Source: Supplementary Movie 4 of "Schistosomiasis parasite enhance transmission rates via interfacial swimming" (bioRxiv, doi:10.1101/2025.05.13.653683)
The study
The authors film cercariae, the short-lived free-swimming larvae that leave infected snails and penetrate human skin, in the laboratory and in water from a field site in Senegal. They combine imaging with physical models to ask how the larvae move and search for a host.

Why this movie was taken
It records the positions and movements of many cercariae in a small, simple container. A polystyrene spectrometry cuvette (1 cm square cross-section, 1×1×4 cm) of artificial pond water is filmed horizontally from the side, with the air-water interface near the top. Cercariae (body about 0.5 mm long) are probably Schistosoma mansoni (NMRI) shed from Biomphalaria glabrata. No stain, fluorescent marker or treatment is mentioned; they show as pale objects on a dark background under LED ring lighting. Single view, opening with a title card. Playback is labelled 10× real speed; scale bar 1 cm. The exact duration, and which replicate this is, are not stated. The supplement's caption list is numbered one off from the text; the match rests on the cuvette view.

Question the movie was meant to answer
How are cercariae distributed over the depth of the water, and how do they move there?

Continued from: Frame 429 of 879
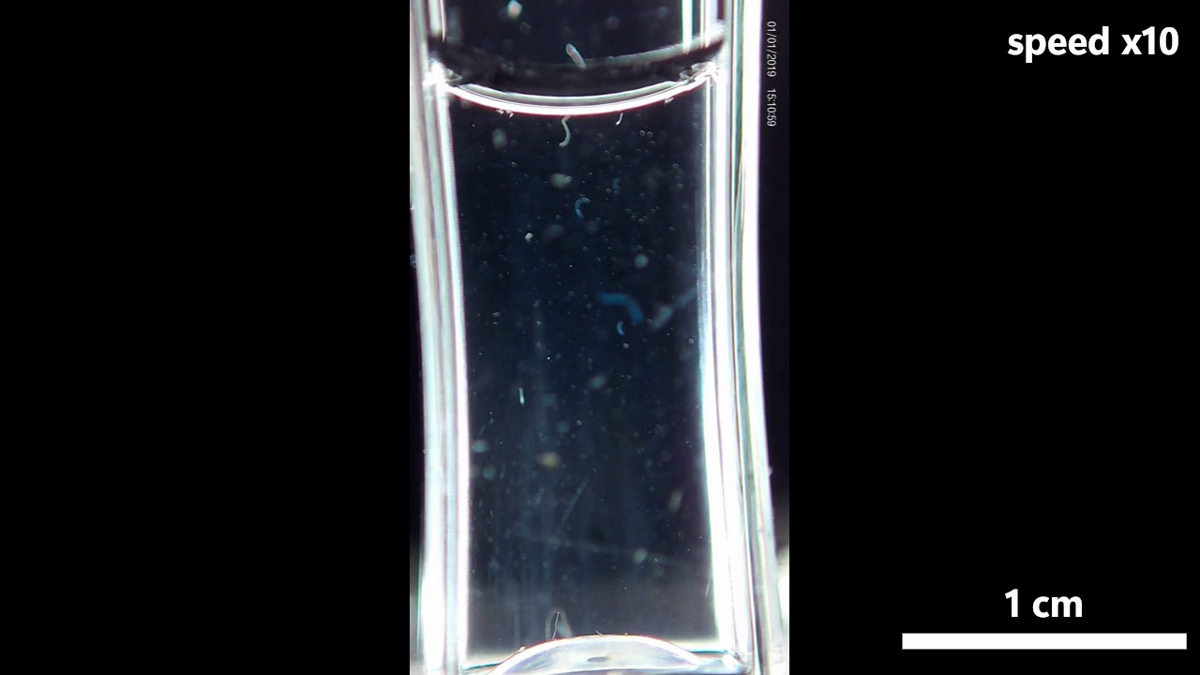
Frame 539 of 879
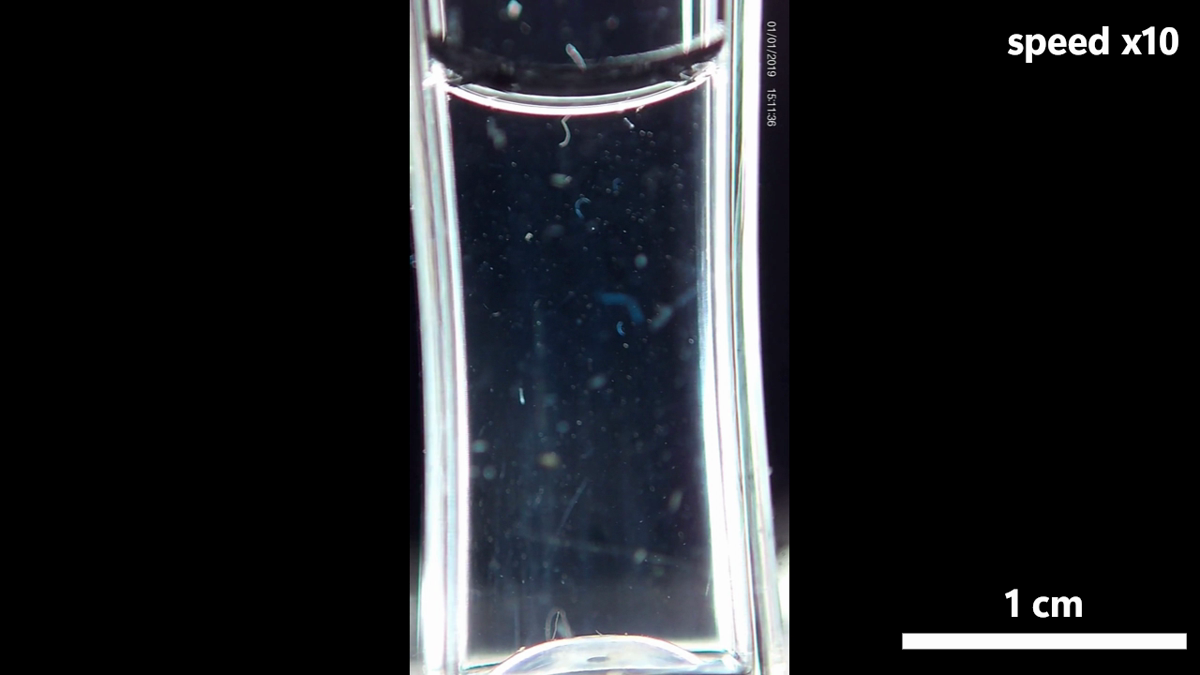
Cercariae stay mainly in the top 1-2 mm of water. Over 37 seconds short bodies keep running, tilting and shifting just beneath the meniscus, about five visible at a time and at most eight, though reflections may inflate the count. In the sharpest views a hanging larva shows a thick body at the lower end and a thinner tail above. Some slip a fraction of a millimetre below the surface, tail end up, as expected if the body is the heavy end, then are lost among the bodies at the interface. This suggests intermittent tail beating rather than firm attachment.

No larva climbs through the deeper water, but one blurred body sinks close to a side wall, partly hidden by its glare, at about 0.09 mm/s. By the end it is about 3 mm below the meniscus. The surface layer therefore loses members quietly.

The tiny bright particle rises about 3 mm along a smooth arc, averaging 0.08 mm/s, and curves over the top of the convection loop it earlier descended. It confirms that the same slow circulation persists. The earlier climbs from the floor were several times faster and required swimming.

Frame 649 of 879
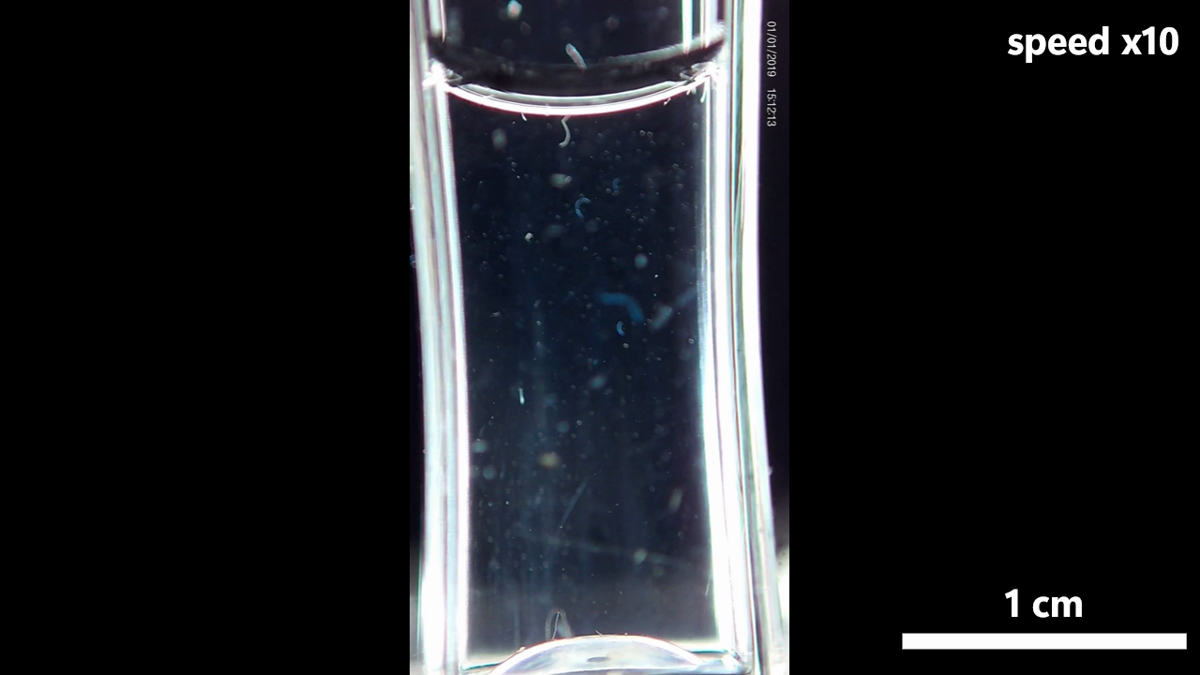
A cercaria swims a deep U below the interface, showing that the surface layer is not sealed. About 15 seconds in, a short body comes away from the region of one side wall about 2 mm down and swims obliquely downward at 0.6 mm/s, far faster than sinking. It turns about 2.8 mm below the meniscus and rises into the middle of the cuvette. There it stops for nearly 3 seconds, losing height at about 0.1 mm/s, then climbs about 1.9 mm in 3 seconds to just under the surface. The whole excursion takes about 11 seconds. Its start is hidden, so whether it left the surface is not seen.

Just below the meniscus another larva hangs nearly vertical for a few seconds with its thick body down, its thin tail and spread fork uppermost and a widening gap above the fork. It then bends and returns to the surface, so contact with the interface was not needed to hold that posture.

Beside one wall the half-hidden blurred body sinks a further 2.9 mm at 0.08 mm/s, with no visible burst. The tiny particle passes the top of the convection loop and starts down the far side.

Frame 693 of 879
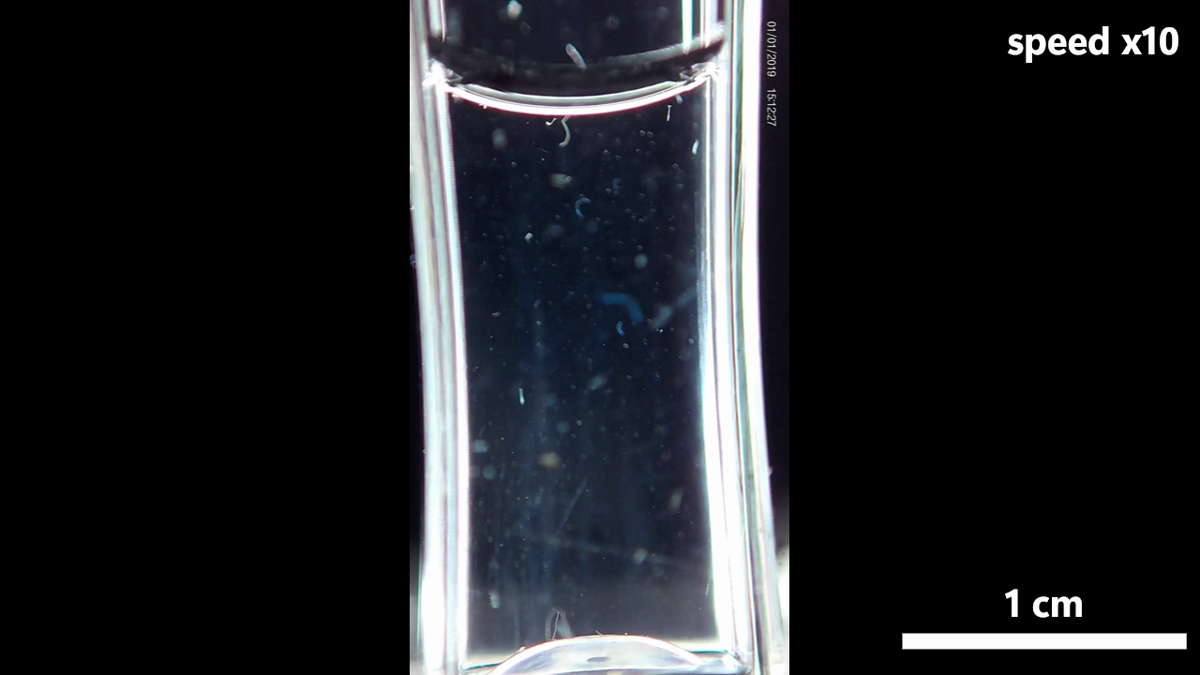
Cercariae exchange between the surface and the water below in both directions, so repeated return keeps up the surface layer. Beside one wall a blurred larva climbs about 5.8 mm from mid-depth to the interface in some 9 seconds, near 0.66 mm/s. It starts where the half-hidden body had been sinking and is probably the same animal, restarted after nearly a minute of passive descent.

At the opposite corner a larva leaves the cluster quickly, is about 0.8 mm down within a second or two, then drops only about 0.6 mm in the next 8 seconds while turning through horizontal to near vertical. That slow phase is close to the speed of the descending water there; the fast start probably includes tail strokes. Near the floor another blurred body appears and rises about 1 mm in 5 seconds.

Just under the meniscus one larva is clearly T-shaped for about 5 seconds, its thick body hanging below a thin tail and a crossbar, which is probably the spread fork. It stays within about half a millimetre of the surface, curls once and straightens again. *S. mansoni* is known to swim tail-first (PMC9495596), so this posture points its leading end at the surface.

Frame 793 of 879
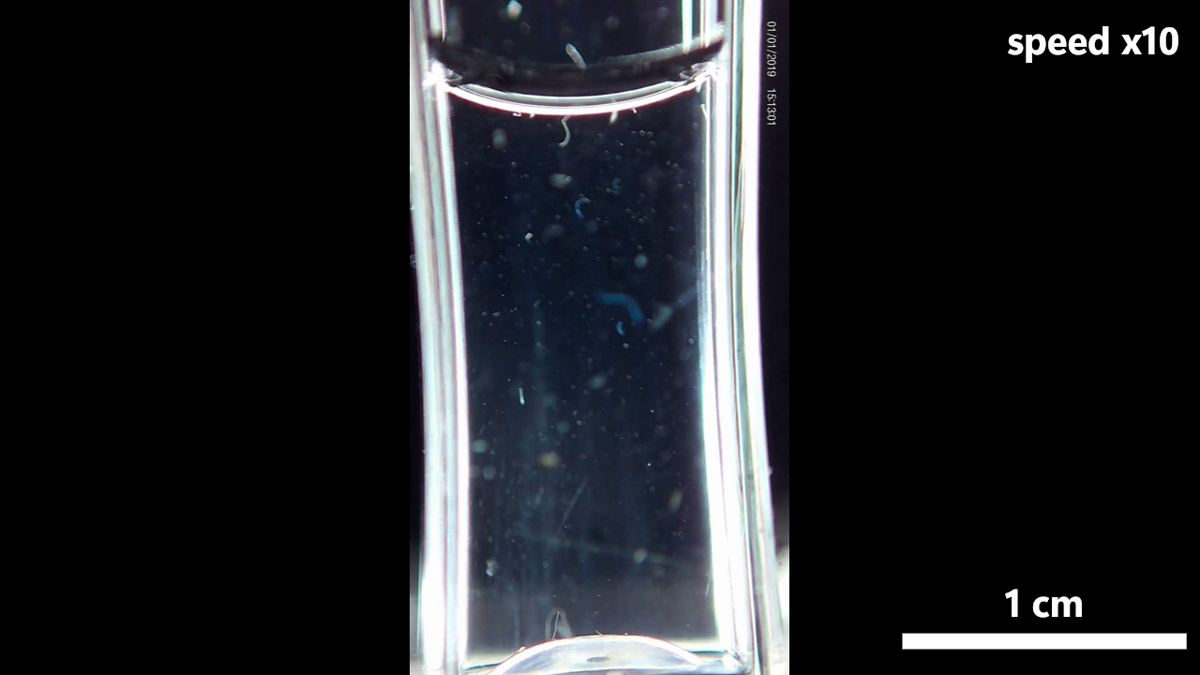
The cercaria that had left the meniscus corner swims straight back. Within the first 2 seconds it bends and rises about 1.3 mm along the wall, near 0.65 mm/s, into the cluster at the interface, so its slow descent was a pause.

Near the floor a larva repeats the same cycle on a smaller scale. The blurred body there rises to about 2 mm above the floor in 4 seconds, then sinks at about 0.18 mm/s and is lost at the bottom about 18 seconds in. Some 4 seconds later a similar body, probably the same one, rises again at about 0.16 mm/s and ends about 2 mm up. Its rises are several times slower than the climbs to the surface and it never reaches mid-depth, so it may be beating weakly, or moving largely along the line of sight.

Most larvae remain under the meniscus, where short bodies run sideways or tilt from moment to moment; at the end about five are visible from one side to the other. The tiny particle falls about 3 mm in 33 seconds, 0.09 mm/s, with the descending side of the convection loop.

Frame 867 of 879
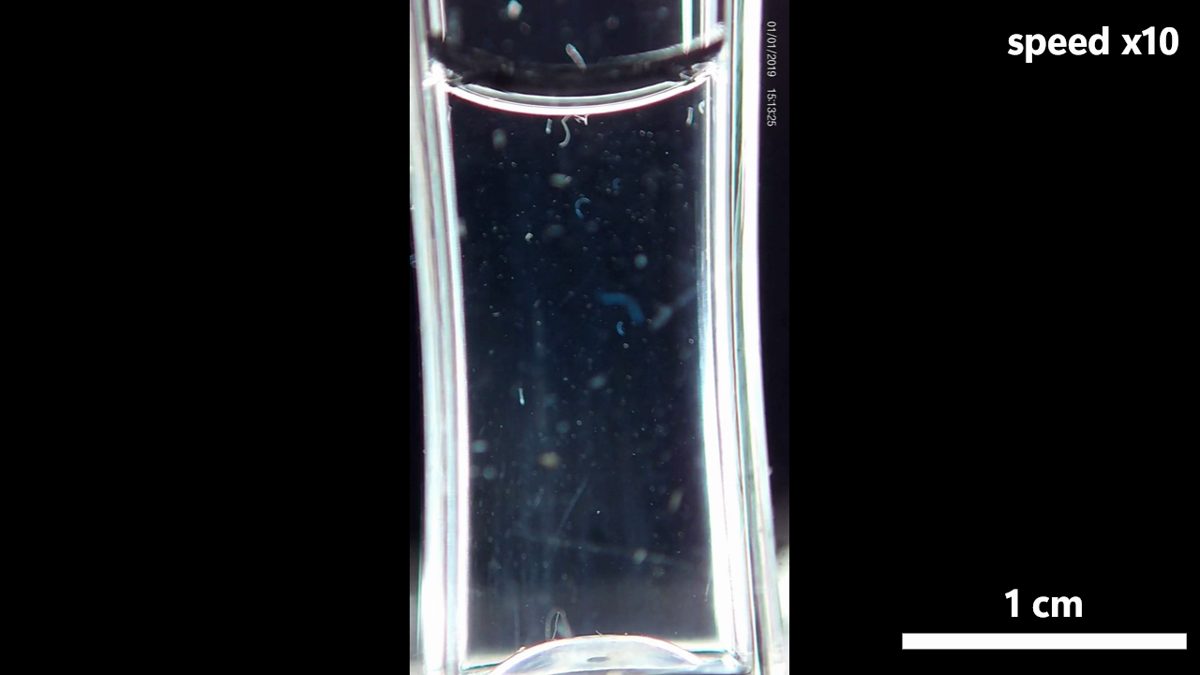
Cercariae leave and rejoin the air-water interface in two ways here. One sinks quietly: a blurred probable larva beside one wall descends about 2.8 mm in 25 seconds at a steady 0.11 mm/s, with no visible burst, so its tail is probably at rest. The water on this side rises where fine specks show it, so the flow is unlikely to be dragging it down.

Another makes a powered U. About 6 seconds in, a bent body is seen just below the middle of the meniscus. It dips to about 1.3 mm below the surface and curves back up near one wall within about 5 seconds, moving near 0.6 mm/s in both directions. This is too fast to be sinking followed by a climb.

Near the floor the blurred larva sinks again at about 0.14 mm/s and is lost at the bottom, so it has settled and not swum off. Other bodies keep shifting along the surface, and at the end several hang near-vertically, including one with a small gap above it, which argues against firm attachment for that larva. The tiny particle slows as it rounds the bottom of the convection loop.

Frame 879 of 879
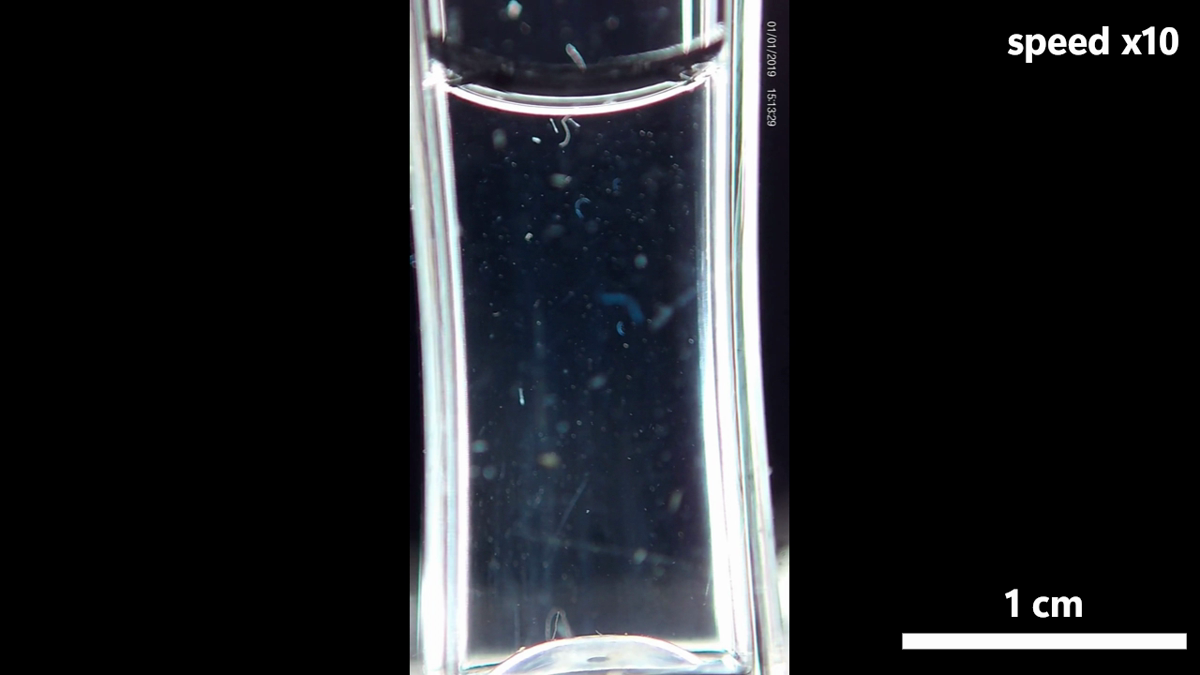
The cercariae end as they have spent most of the film, gathered under the air-water interface with individuals slipping away and holding height below it. Near the middle of the meniscus a short body separates, dropping fastest in the first second, then settling to about 0.09 mm/s as it turns nearly horizontal. That resembles the earlier passive descents, so its tail has probably gone quiet. The tiny particle only drifts sideways along the bottom of the convection loop.

The blurred larva beside the wall sinks for about 3 more seconds, then turns and rises about a quarter of a millimetre in just over a second. That is faster than the rising water beside it, so its tail has probably restarted. Bodies at one corner become hard to see, while two oblique ones remain near the middle.

Taken together, the movie supports a surface-biased population that swims along the interface, dips below it in U-shaped loops, and is renewed by powered climbs near 0.6-0.7 mm/s and thinned by slow sinking. Larvae at the surface mostly keep moving; whether surface tension also helps to hold them is unresolved.

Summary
Cercariae are denser than water, so their depth depends on tail-driven swimming, passive sinking and time spent at the air-water interface. The clocked footage covers about four and a half minutes, from 15:08:57 to 15:13:29. Throughout, short bodies swam sideways under the meniscus near 0.8 mm/s, in both directions. Several larvae sank with little sign of swimming at about 0.08-0.18 mm/s and then restarted: three climbed to the surface around 15:09:45-15:09:55, and an oblique one reached the floor near 15:10:28. About 2 seconds later a larva left that spot, and it and a second rose about 12 mm to the surface by about 15:10:52, at about 0.7 mm/s while moving. Others made U-shaped loops below the interface, at about 15:10:03, 15:11:52 and 15:13:06. One sank beside a wall for nearly a minute, then what was probably the same larva swam back up by 15:12:23; another rose from the floor and settled again twice. Fine specks trace a steady convection loop of about 0.1 mm/s, rising on one side and descending on the other. Tails and forks show only in the sharpest larvae near the surface; elsewhere beating is inferred from speed and body bending.

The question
The movie answers most of it. On average about four larva-sized bodies were visible within 2 mm of the surface and about one deeper, and some times had almost none deeper. Frames 319, 429-539, 649 and 793 show the surface group best. Larvae moved by swimming along the interface, by U-shaped loops (frames 259-277, 585-619 and 809-825), by climbs at 0.6-0.7 mm/s (frames 193-237, 341-405 and 653-679) and by slow descents. Sinking is not simply flow, since the oblique larva sank beside rising water. The size of the bias is uncertain: the total number is unknown, reflections double some bodies, and bright walls and meniscus hide others. Distances follow the drawn bar, which makes the water only about 6 mm wide; if the cuvette is really 1 cm across, all lengths and speeds are at least 1.4 times larger. This is one cuvette with no dead-larva control.

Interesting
First, passive spells can end abruptly. The oblique larva sank for at least 90 seconds beside rising water, and a larva left the same point on the floor about 2 seconds later. Touching the floor may trigger swimming, or the timing may be chance. I am sure of the descent and fairly sure that it is the same animal. Tracking many larvae in deeper and shallower vessels would show whether restarts cluster at the floor.

Second, larvae just under the surface can hang with the body down and the spread fork up, sometimes with a clear gap above the fork (around frames 571-577 and 677-693). The heavy body may set this posture, which would point a tail-first swimmer back to the surface whenever it pauses. The posture is fairly secure, its cause is not. Comparing live and killed larvae in still water would test it.

Third, U-shaped loops were powered downward as well as upward, at about 0.6 mm/s. They may let a larva sample the water below and return without losing the surface, or simply be surface swimmers that tip downward. The loops are secure, their purpose unknown. Two-camera 3D tracking with high-speed tail imaging would show how the turn is made.

